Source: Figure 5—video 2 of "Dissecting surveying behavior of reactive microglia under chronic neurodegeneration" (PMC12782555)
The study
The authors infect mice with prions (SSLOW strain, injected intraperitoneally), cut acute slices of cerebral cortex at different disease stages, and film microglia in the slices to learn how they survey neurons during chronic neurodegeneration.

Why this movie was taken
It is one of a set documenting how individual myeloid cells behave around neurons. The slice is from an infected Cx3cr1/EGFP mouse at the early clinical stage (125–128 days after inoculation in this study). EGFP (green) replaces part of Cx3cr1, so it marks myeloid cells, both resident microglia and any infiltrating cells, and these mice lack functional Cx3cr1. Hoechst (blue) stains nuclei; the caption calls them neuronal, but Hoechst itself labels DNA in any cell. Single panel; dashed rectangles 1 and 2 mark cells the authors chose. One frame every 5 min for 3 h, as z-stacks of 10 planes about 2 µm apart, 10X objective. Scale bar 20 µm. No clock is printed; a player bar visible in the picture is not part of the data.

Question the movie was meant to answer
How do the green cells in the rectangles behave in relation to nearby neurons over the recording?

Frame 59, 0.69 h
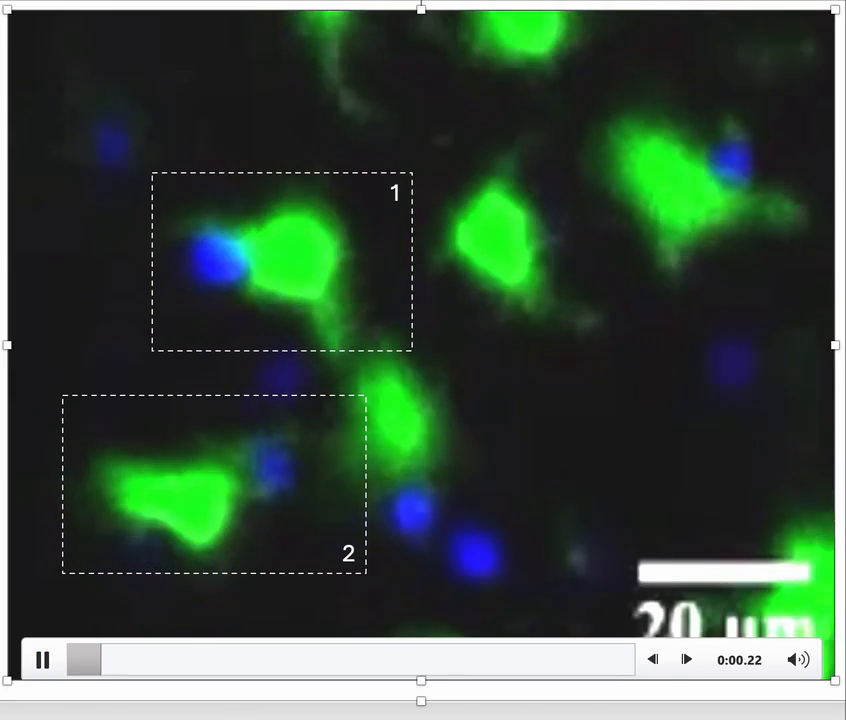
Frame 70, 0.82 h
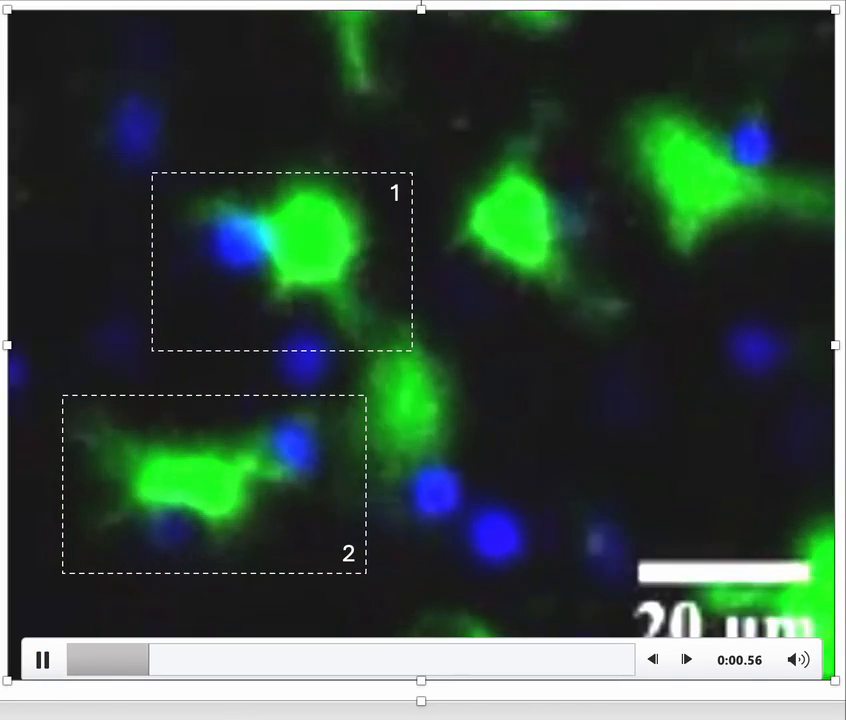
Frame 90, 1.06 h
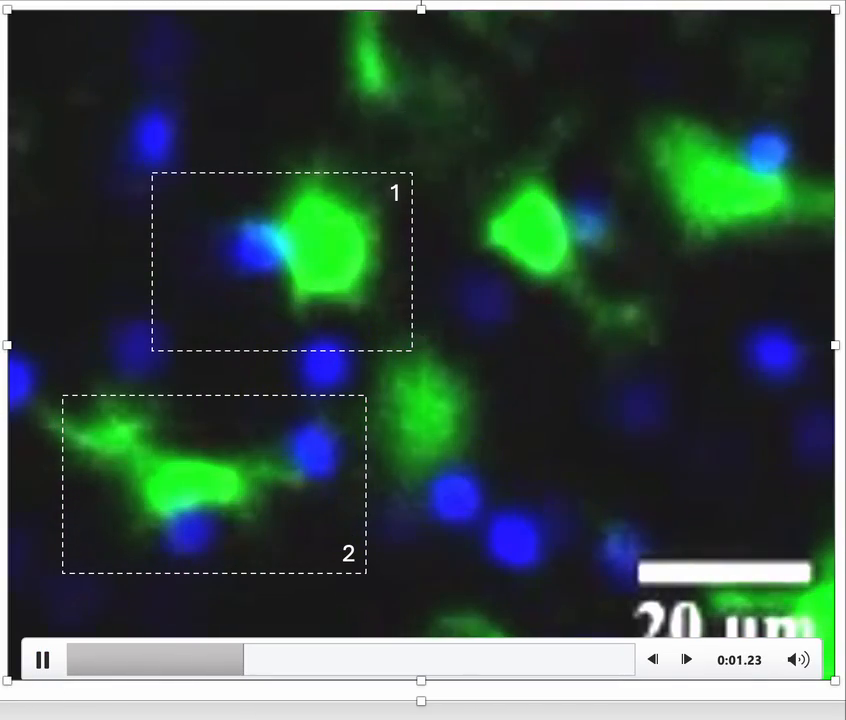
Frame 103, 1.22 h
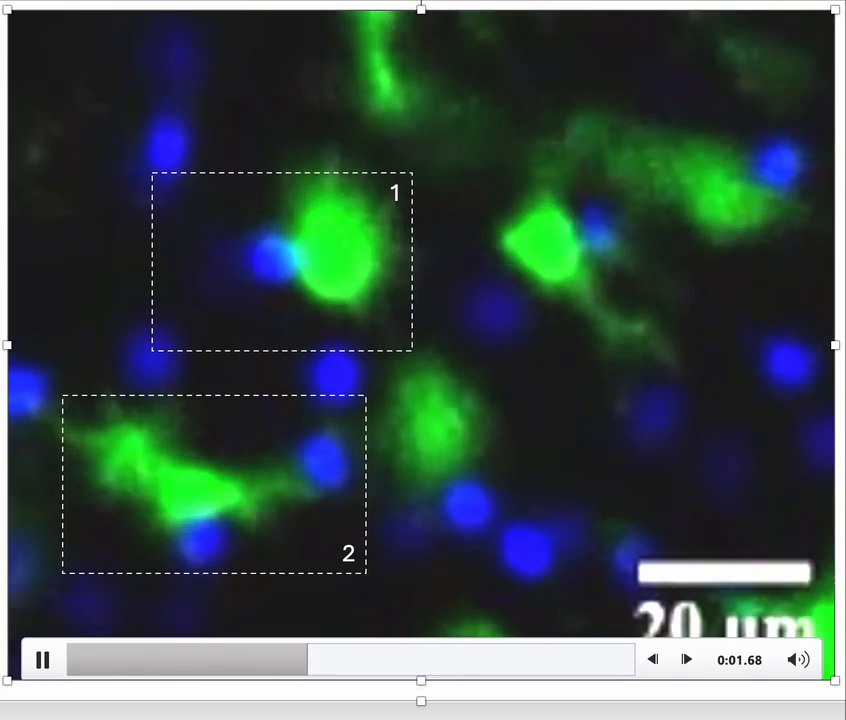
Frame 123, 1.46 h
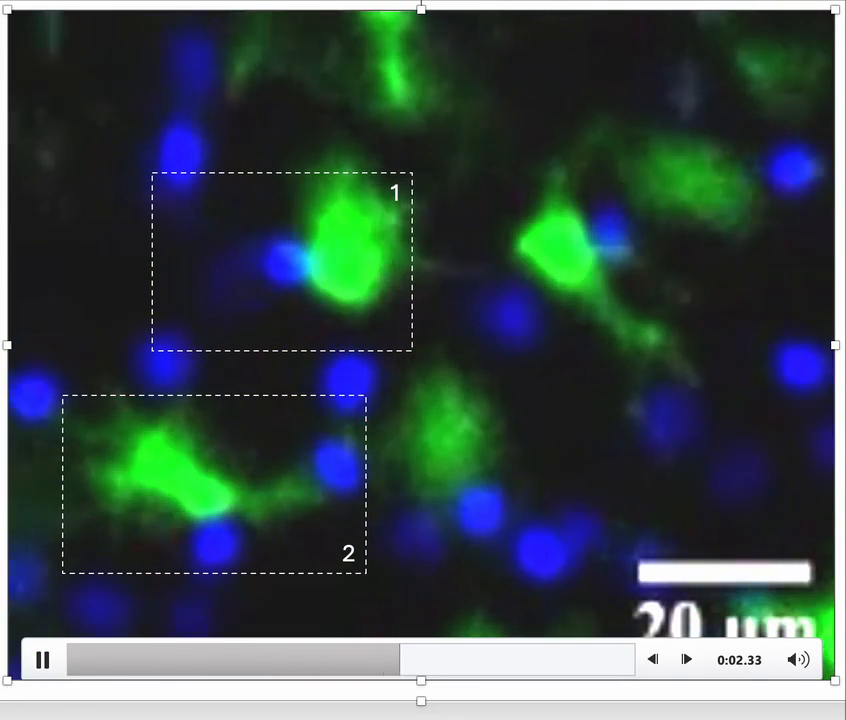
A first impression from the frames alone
Cell 2 slides over one nucleus while keeping a lengthening arm on the nucleus its soma leaves. Seen: after cell 2 bridges to its adjacent nucleus, its soma moves away by several micrometres relative to the nuclei. The arm draws out from about 2 to 10 µm and stays directed at the same nucleus, while the soma's rear tip stays against the nucleus below. Meanwhile the filament that had met a nucleus ahead is lost. Known: surveying microglia usually hold the soma and move processes, and migrating cells usually retract the rear. Inference: a moving reactive cell may keep a selected neighbour under watch, using one nucleus-bearing cell as a pivot and another as a tether. A passive trailing tail is the main alternative.

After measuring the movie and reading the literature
Immune cell shifts away while trailing an arm
In a slice of prion-infected mouse brain, the body of one immune cell shifted about 8 to 10 micrometres while an arm was left drawn out toward a nucleus it had been touching; one cell in a flat picture cannot show whether this is a deliberate hold or a tail that is slow to withdraw.

Whether a moving microglial cell can keep hold of a neighbour it is leaving cannot be decided from this movie. That needs depth, a neuronal label and many departing cells, and only one such cell is shown here. The one alignment test that could be run went against my earlier account: once the nucleus under the rear tip is excluded, 7-18% of directions from that tip meet a nucleus within 10-13 µm, not half. The arm did start beside that nucleus, however, so its direction is inherited and the figure is not proof of choice.

What is seen is this. The true 3 h occupy frames 53-169. Against near-rigid nuclei the body of cell 2 moved from about 11 to 19-20 µm from the nucleus it had bridged. Other cells moved 1-3 µm, with a small common leftward part, so roughly 8-10 µm belongs to the cell. Its arm lengthened from about 2-4 to 10 µm. Its edge stayed near the centre of a lower nucleus, which was almost unlit at the start. A front filament came near another nucleus and was lost. The claim of a kept contact is only partly borne out: faint green always reached the departed nucleus and the middle of the arm stayed fairly bright, but the brighter end withdrew 2-4 µm and rim signal about halved.

In Fig 4-video 4 two cells also left tails. One ended beyond the nuclei and lasted about two hours; the other ended beside a nucleus and lasted about half an hour. In Fig 4-video 1 a moving cell left no lasting tail. Thus 3 of 4 departing cells examined, in 2 of 3 movies with such cells, had tails, and a nucleus at the tip did not go with longer persistence. These were picked by eye, and the uninfected control had no departing bodies.

I favour late retraction of an old process (about 60%), with a selective tether and a depth effect as open rivals. Hoechst does not show that the nucleus is neuronal, and the cell's own nucleus may have stayed in the rear tip, in which case cytoplasm spread forward rather than the body leaving. Cause and mechanism are untested.

The paper reports cells holding one neuron while enveloping another and bodies moving along some processes while others retract; its plots follow bodies only. Long trailing ends are known in macrophages with impaired retraction. What remains new is one drawn-out arm in one cell.

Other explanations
1) Selective tether, about 20%. For: the arm persists about 2.5 h toward one nucleus while the front filament is lost; low chance alignment (7-18%). Against: contact at the rim weakens, one cell, the tails in Fig 4-video 4. 2) Depth or projection effect, about 20%: arm passes over or under NR, or parts of a tilted cell come into view. For: dim green reaches and at some times passes NR, all cells shift a little leftward, nuclei brighten greatly (NB 11 to about 220). Against: brightening also occurs in the control as expected from dye uptake, and cell 2 shifts several times more than the others. 3) The cell's own nucleus stayed in the rear tip and cytoplasm spread forward, so the body did not truly leave: blue inside the rear tip is only a shoulder on NB's signal, undecided; compatible with any of the above.

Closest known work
PMC12782555 (source, passages and Figs 2-5 opened): holding one neuron while spreading to another is the nearest report; left over as new is only the drawn-out rear arm on the nucleus left behind, in one cell. PMC4848558 (passages opened): macrophages and monocytes, tail retraction depends on Rho, cells lacking RhoA and RhoB have very long trailing ends with faster bodies; same body/tail uncoupling, in culture, no neurons. PMC13365027 (passages opened): mobile microglia in aged mice, no trailing-arm result in the passages read. PMC12157537 (preprint of the source) and PMC6863396 (rear retraction and membrane tension): abstracts only.

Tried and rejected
Chance alignment as an argument for the passive tail: withdrawn after excluding the nucleus under the rear tip (51-57% fell to 7-18%). By area, 8% of the non-nuclear field lies within 1 µm and 17% within 2 µm of a nucleus edge, which also makes chance placement uncommon. NB's mask is large (4067 against 2771 px for NR) and may include a neighbour, so 7-18% may be slightly low. Uniform fading of the arm: withdrawn. Sideways drift as the main cause: rejected. Tracker values for the Fig 4-video 4 tail after about 115 min and its body after about 60 min (jump to another lobe) not used; disappearance of the tail was judged by eye. Stripes right of NR discarded as likely rectangle-line artefact. 0 min segmentation merged with the border in a check, not used. Own nucleus in the rear tip: undecided.

